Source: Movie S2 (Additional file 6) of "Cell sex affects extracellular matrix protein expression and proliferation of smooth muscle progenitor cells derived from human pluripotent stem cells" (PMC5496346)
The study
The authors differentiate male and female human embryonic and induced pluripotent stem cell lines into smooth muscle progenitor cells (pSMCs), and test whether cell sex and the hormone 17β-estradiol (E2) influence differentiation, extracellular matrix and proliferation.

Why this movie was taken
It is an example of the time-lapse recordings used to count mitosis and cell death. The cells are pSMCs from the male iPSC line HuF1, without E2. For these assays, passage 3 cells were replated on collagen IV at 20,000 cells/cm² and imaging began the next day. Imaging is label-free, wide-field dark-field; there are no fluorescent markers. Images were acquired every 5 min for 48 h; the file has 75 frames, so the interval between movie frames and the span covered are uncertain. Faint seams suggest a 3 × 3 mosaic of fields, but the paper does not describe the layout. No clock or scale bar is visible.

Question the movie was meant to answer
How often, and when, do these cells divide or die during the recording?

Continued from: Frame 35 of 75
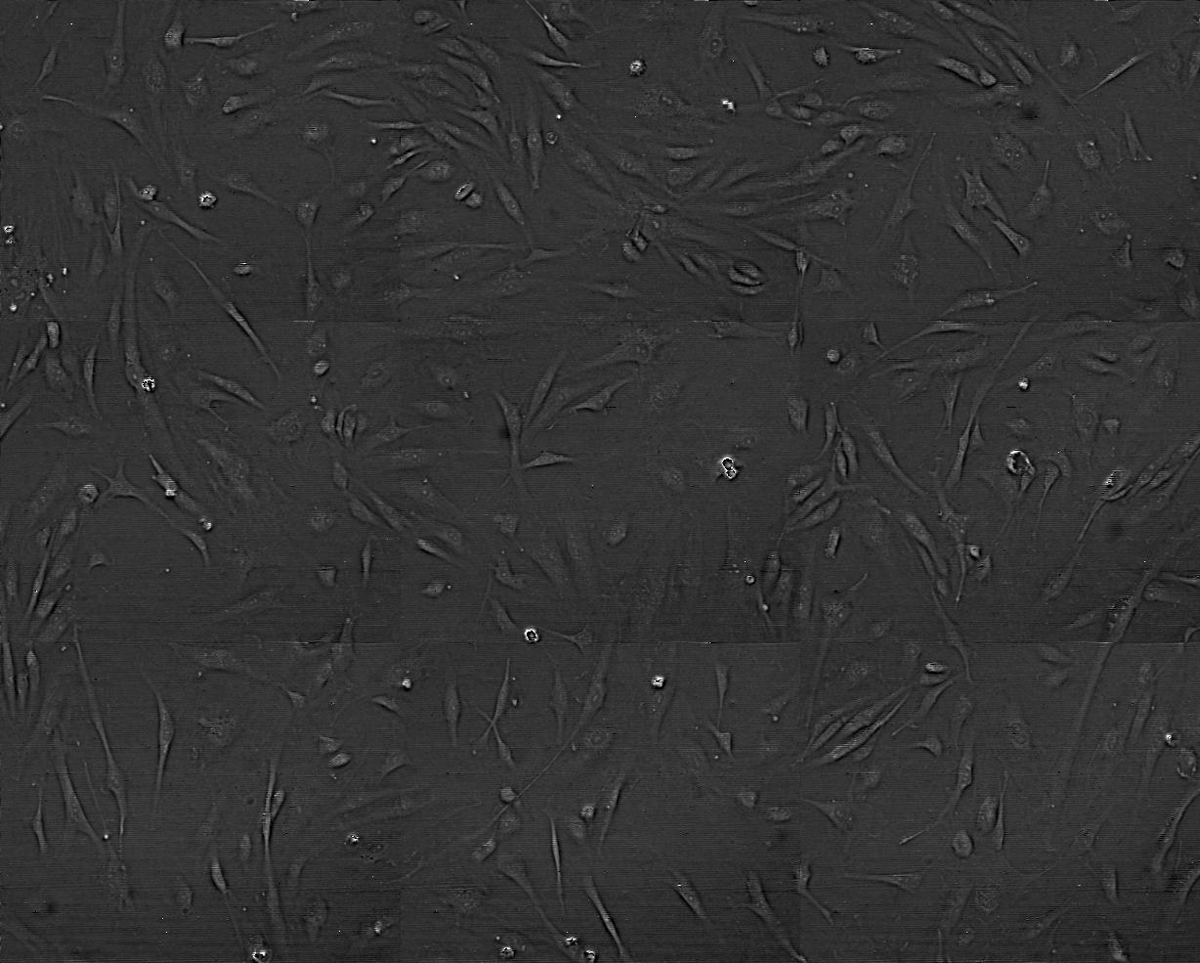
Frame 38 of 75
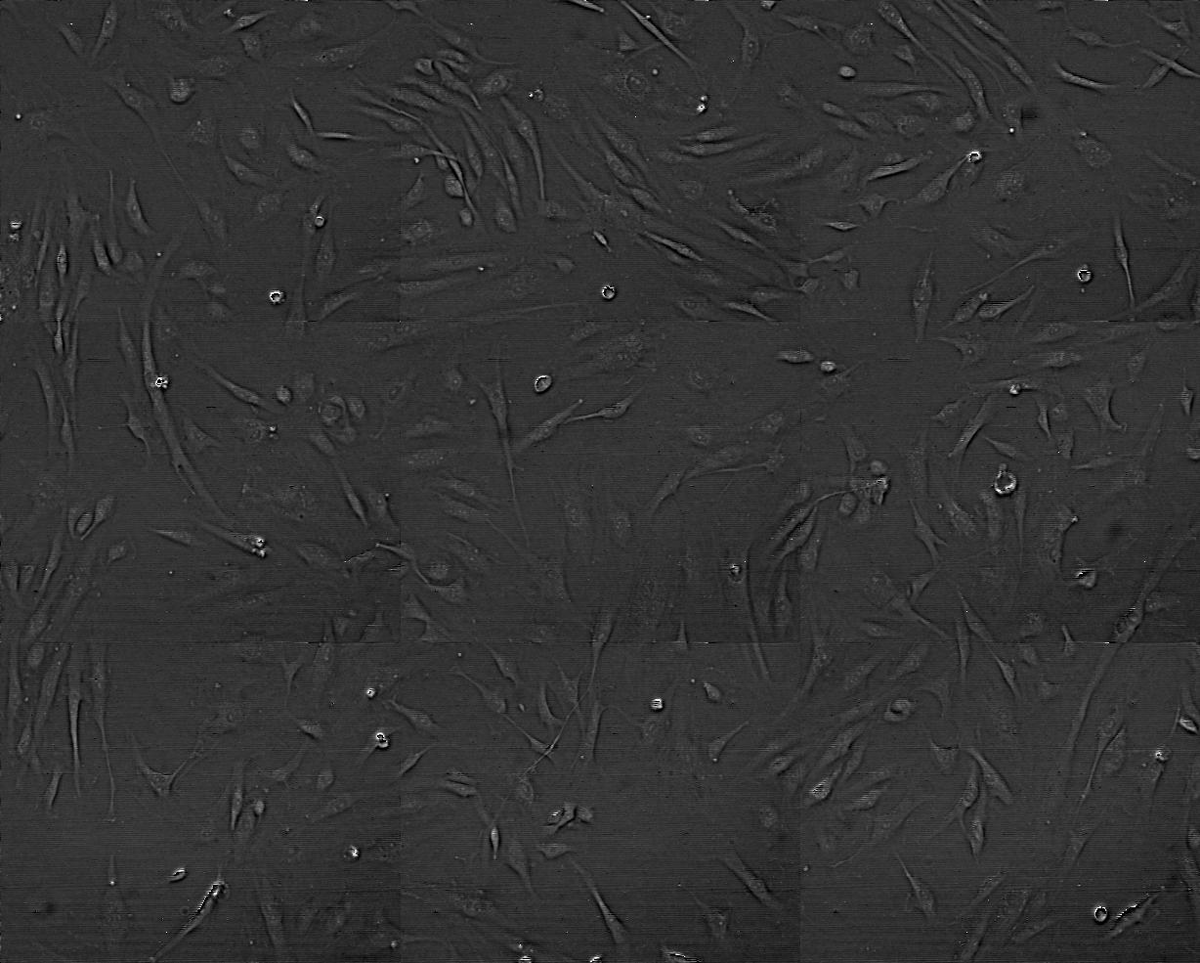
The progenitors give the clearest division so far. In the upper-right field, a cell became a large, smooth sphere, took a two-lobed, pinched outline one frame later, and has now given way to elongated cells, one with a small refractile body at its tip. This order fits mitotic rounding, cytokinesis and respreading, in which an actomyosin ring typically cleaves the cell before the daughters re-form adhesions. The tip could be a daughter still rounded, or debris.

The two-lobed body in the middle field was replaced within one frame by adjacent spread cells, favouring division over death. Near the border of the upper-middle and upper-right fields, a brief sphere gave way to two small flat cells, possibly sisters.

By contrast, the large ring-edged body in the right-middle field is not a newly rounded cell. It is the granular mass present since the first frame, now with a smoother rim and a small protrusion, so it was probably dead from the start. Compaction could give it this rim. Enclosure by a neighbour is another possibility, since normal tissue cells can engulf dead ones [PMC6695441], but nothing here shows it. The body atop the lower-middle field also remains compact. New single spheres, including ones in the middle and upper-middle fields, are still unassigned.

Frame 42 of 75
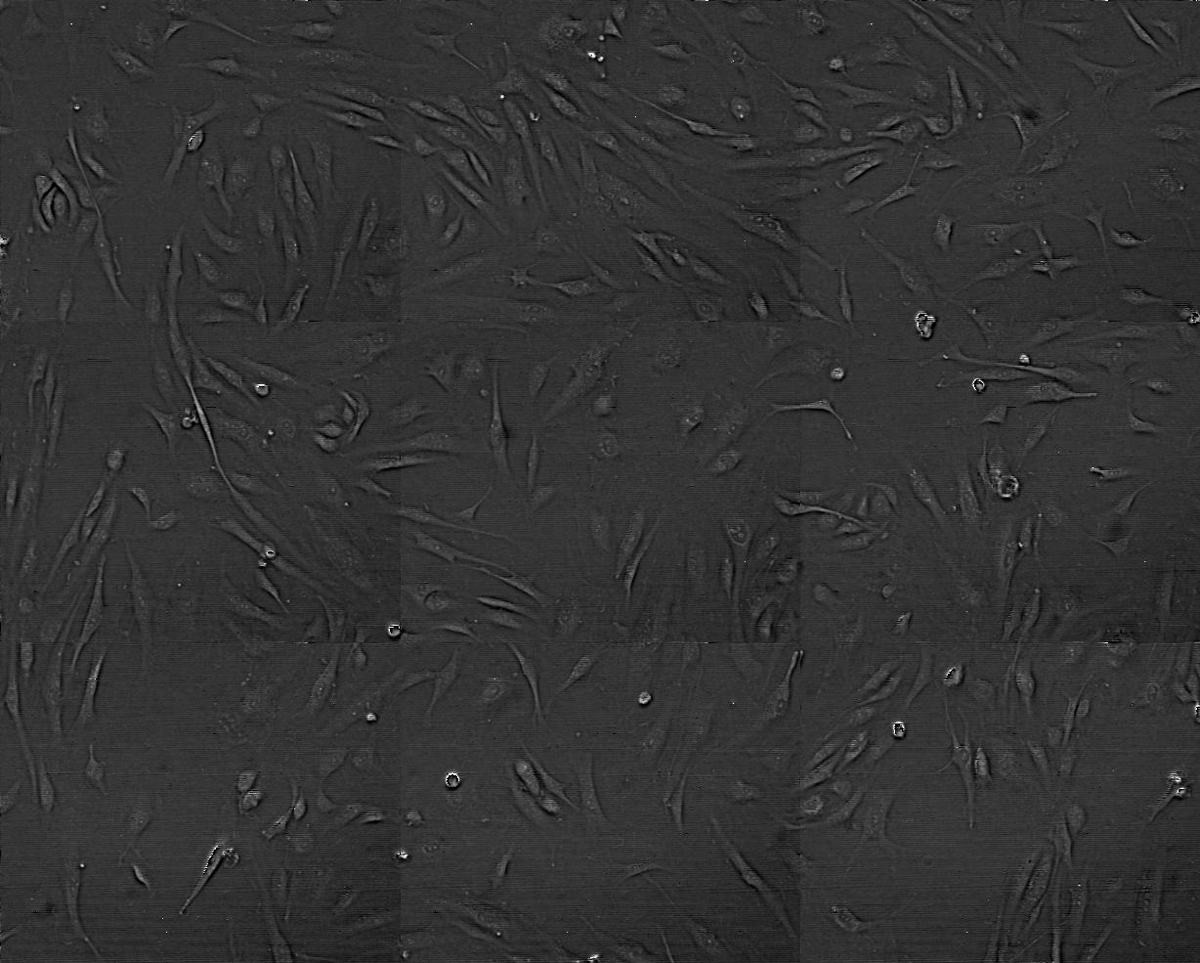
The progenitors keep sorting into brief and prolonged rounding. In the lower-middle field, two refractile bodies stand side by side within a cluster of small compact cells, then give way within one frame to flatter, elongated cells. Division is possible, but several cells in this cluster thicken and flatten over the interval, so brief rounding without division also fits. The single spheres I left unassigned in the middle and upper-middle fields lost their rounded form within one frame. That speed favours mitosis and respreading over lingering death, although I cannot trace the daughters.

Other bodies stay round. The large ring-edged body in the right-middle field has lost its small protrusion. Because this is the old granular mass, a fragment coming loose or settling is likelier than a living cortex retracting a bleb. A smaller sphere nearby also stays compact, as does the body atop the lower-middle field.

At the upper edge of the right-middle field, a new ring-edged sphere turns lobed within one frame; cytokinesis and death-related blebbing both fit. Several fresh spheres, including two in the lower-right field, await a fate.

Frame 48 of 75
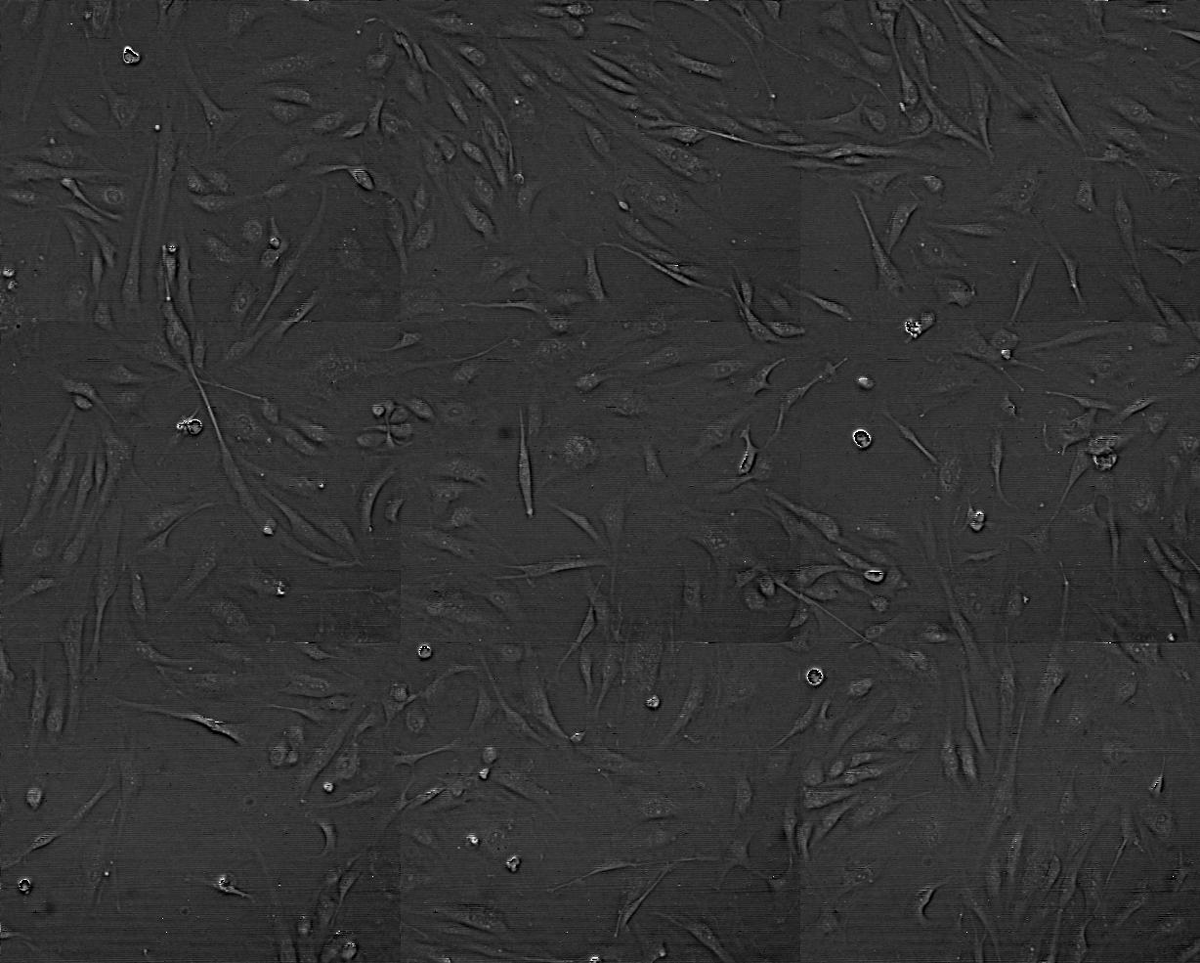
The progenitors complete another well-ordered division. In the lower-middle field, a cell rounds up, persists as a large ring-edged sphere for a second frame, becomes two equal touching spheres in the next, and has now given way to flat cells. Catching the sphere before the matched pair makes division much firmer than in most earlier cases. The longer rounded stage probably spans chromosome alignment, with cleavage and readhesion taking less time.

The two lower-right spheres and the lobed body left open last time all vanished within one frame, which favours mitosis, though I cannot trace their daughters. In the right-middle field, a sphere has become unevenly lobed, so cytokinesis and blebbing both fit.

The old ring-edged remnant there drifts steadily, probably carried by neighbouring cells, and now partly overlaps a spread cell. Such passive transport means movement is no sign of life. The body atop the lower-middle field stays compact. Fresh spheres, including one in the right-middle and one in the lower-right field, show that new cells are still rounding.

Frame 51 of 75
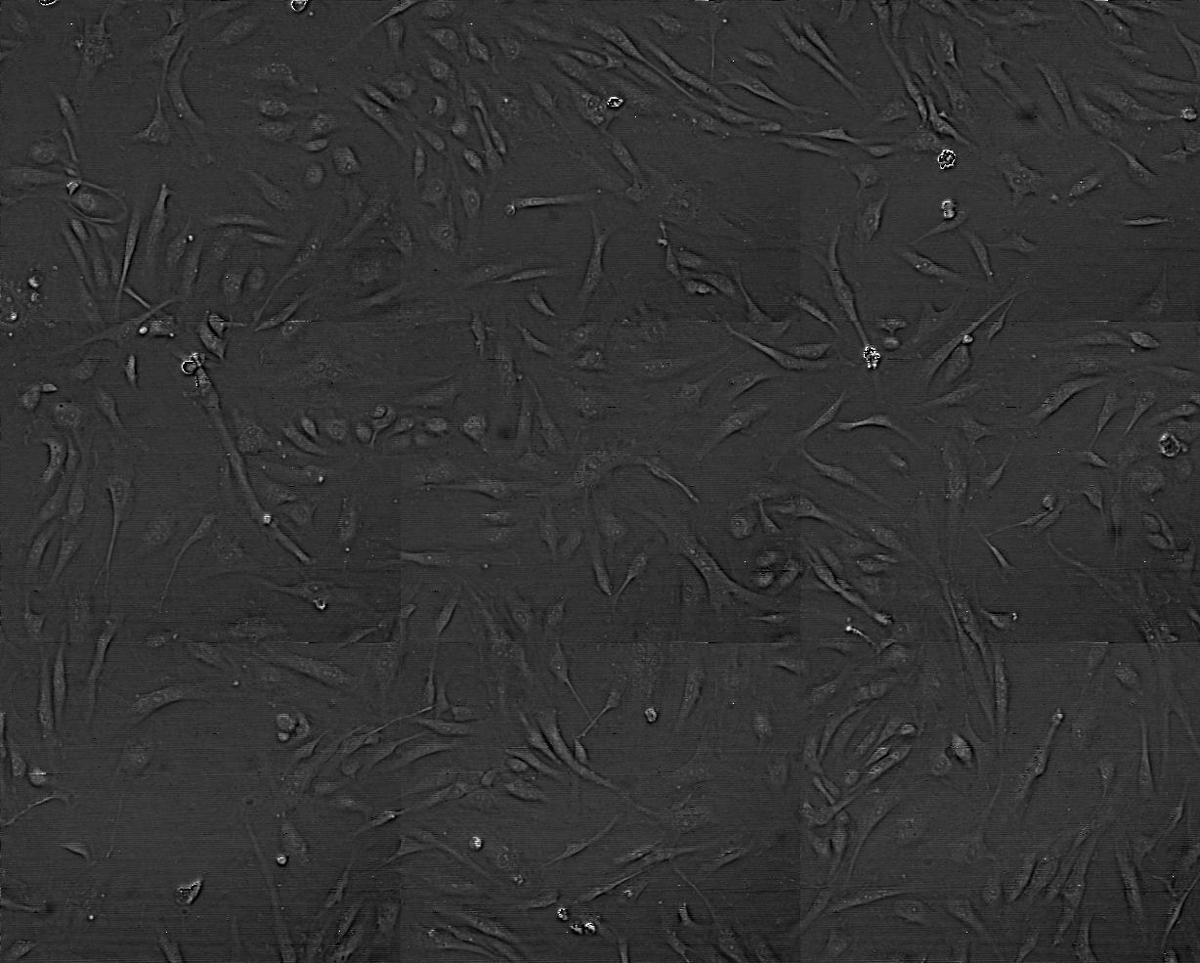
The progenitors divide and, probably, die side by side. In the middle field, a slender spindle collapses within one frame into a smooth sphere, and adjacent spread cells occupy the site in the next. This is a probable division, with cleavage falling between frames. Another cell there draws in its arms more gradually, rounds up, then gives way to spread cells; mitosis is likely, though contraction and respreading of a single cell could look the same. The fresh spheres in the right-middle and lower-right fields have also flattened away.

In the upper-right field, a rounded body covered in small lobes keeps its knobbly outline for two frames, favouring death-related blebbing, in which cortical contraction typically drives membrane outward. Just below it, an elongated refractile body has become two-lobed; cytokinesis is likely, pending respreading.

The granular body at the border of the upper-right and right-middle fields shifts toward a spindle and now sits at its tip, so a living neighbour may be dragging it. The old ring-edged remnant in the right-middle field is lumpier again, as expected of dead material changing shape passively.

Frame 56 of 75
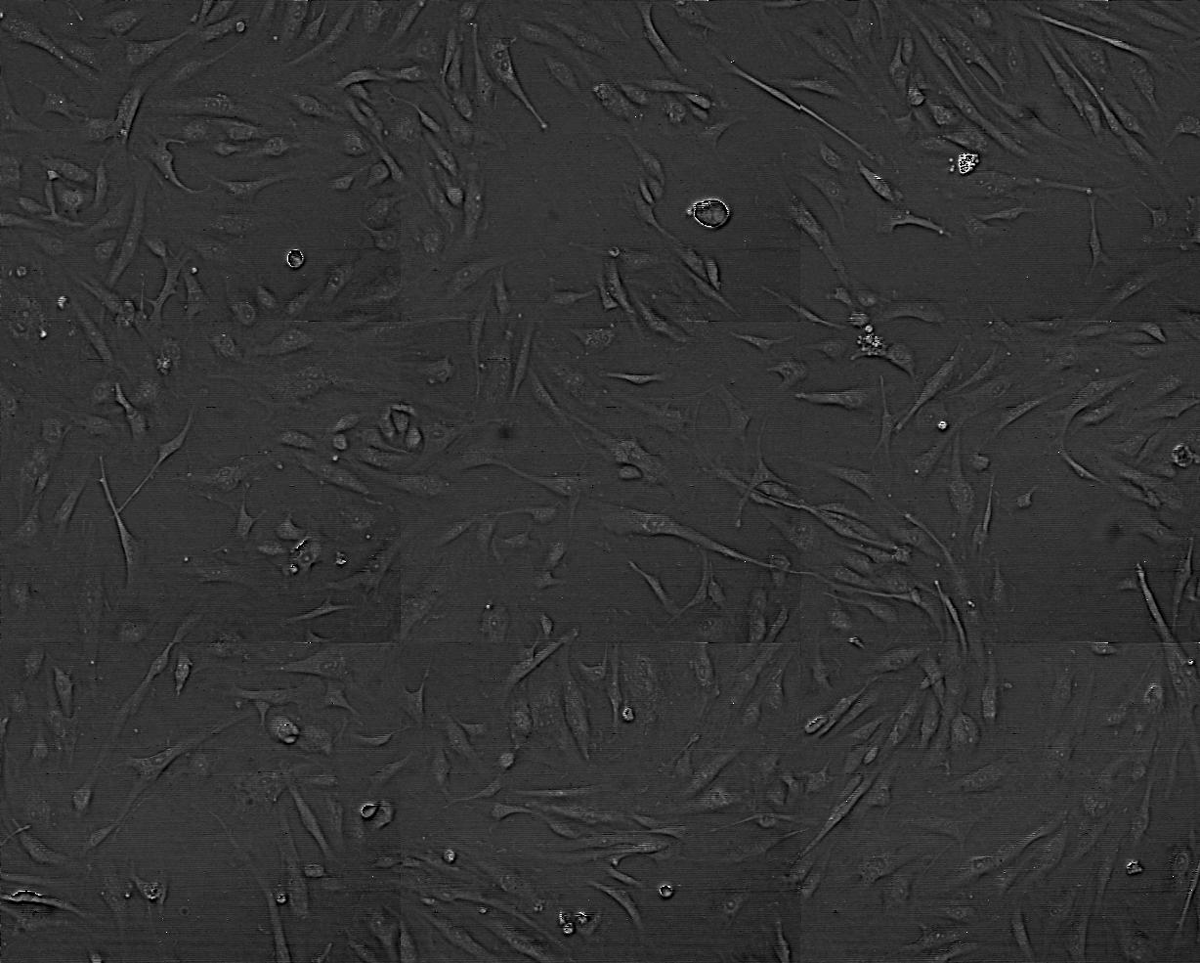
The progenitors show slow dying next to quick division. In the upper-right field, the knobbly body stays rounded throughout, becoming coarsely granular with small particles beside it, which strengthens death; the two-lobed body below it is replaced within one frame by spread cells, favouring division.

In the left-middle field, the long, debris-bearing spindle shortens progressively, and granular fragments now lie at its site. This gradual contraction and apparent break-up suggest death, although a surviving cell could have shed its adherent debris.

Beside the granular body at the upper-right/right-middle border, an oval cell rounds, becomes two small touching bodies, then flattens away, a probable division. The granules are now looser and partly overlie spread cells, so debris is sticking to them or, less certainly, being engulfed.

In the upper-middle field, a very large ring-edged sphere has replaced a broad, flat cell within one frame. Mitotic entry by a large, possibly polyploid cell is likely, but its small side protrusion leaves blebbing possible. The old right-middle remnant shows no recovery.

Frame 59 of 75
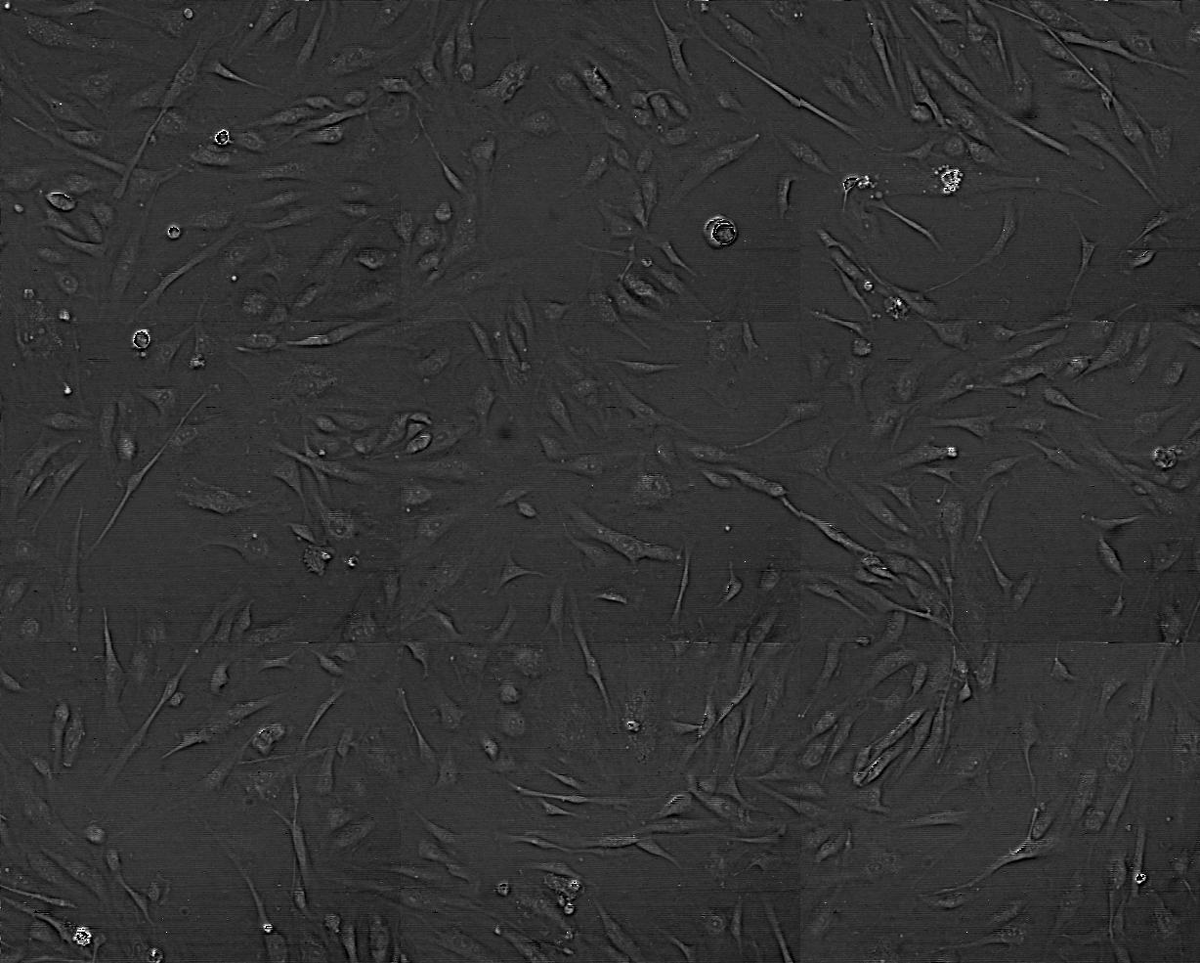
The progenitors show death developing at two speeds. In the upper-right field, the refractile spindle near the site of the last probable division breaks within one frame into a chain of small beads, which then persist and never respread. This fits rapid apoptosis, in which caspases typically drive contraction and fragmentation. If the spindle was one of those daughters, division produced little net gain there. The knobbly body nearby stays granular. Near the lower-left edge, an elongated refractile cell rounds and remains coarsely granular for three frames, so it is probably dying too.

The large upper-middle cell first loses its side protrusion and becomes smoothly round, strengthening mitotic arrest or delay over early blebbing. It has now gained a second, overlapping ring, which could be abnormal or tilted cleavage, or a large bleb.

At the upper-right/right-middle border, debris rides on spread cells, consistent with adhesion. Several new upper-left spheres show that rounding continues, but their fates are open.

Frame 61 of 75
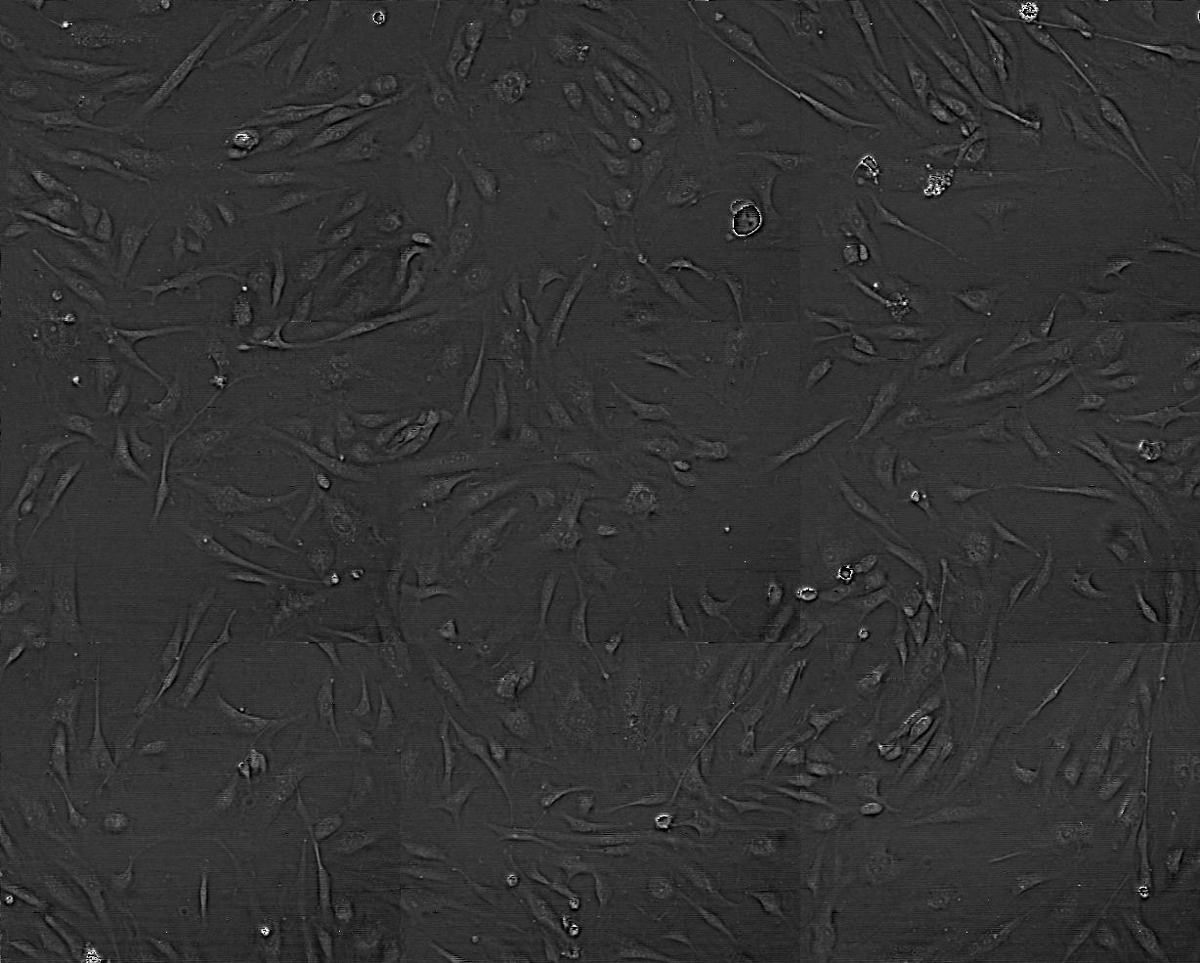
The progenitors split a multicellular strand and keep dividing around cells that fail to. At the middle/right-middle border, several spindles aligned end to end separate within one frame. Probably adhesions released under actomyosin tension, recoiling the cells. Near there, a ring-edged sphere appears among spread cells; it stays round and becomes rougher, with a second refractile oval close by, so mitosis and early blebbing are both open.

In the lower-left of the upper-right field, a folded, elongated cell is followed by two compact, matched bodies side by side, probably sisters just past cytokinesis. Of the upper-left spheres left open, two vanish within one frame, favouring mitosis, though I see no daughters.

The large upper-middle cell's second ring disappears, then small side lobes form, so I now favour membrane blebbing over cleavage; it may be arrested in mitosis and perhaps dying. In the upper-right field, the knobbly body loosens into granules, strengthening death. The body atop the lower-middle field, compact since near the start, has also lost its refractile outline, leaving granules over a broad, flat cell, as expected of late breakdown of a corpse.

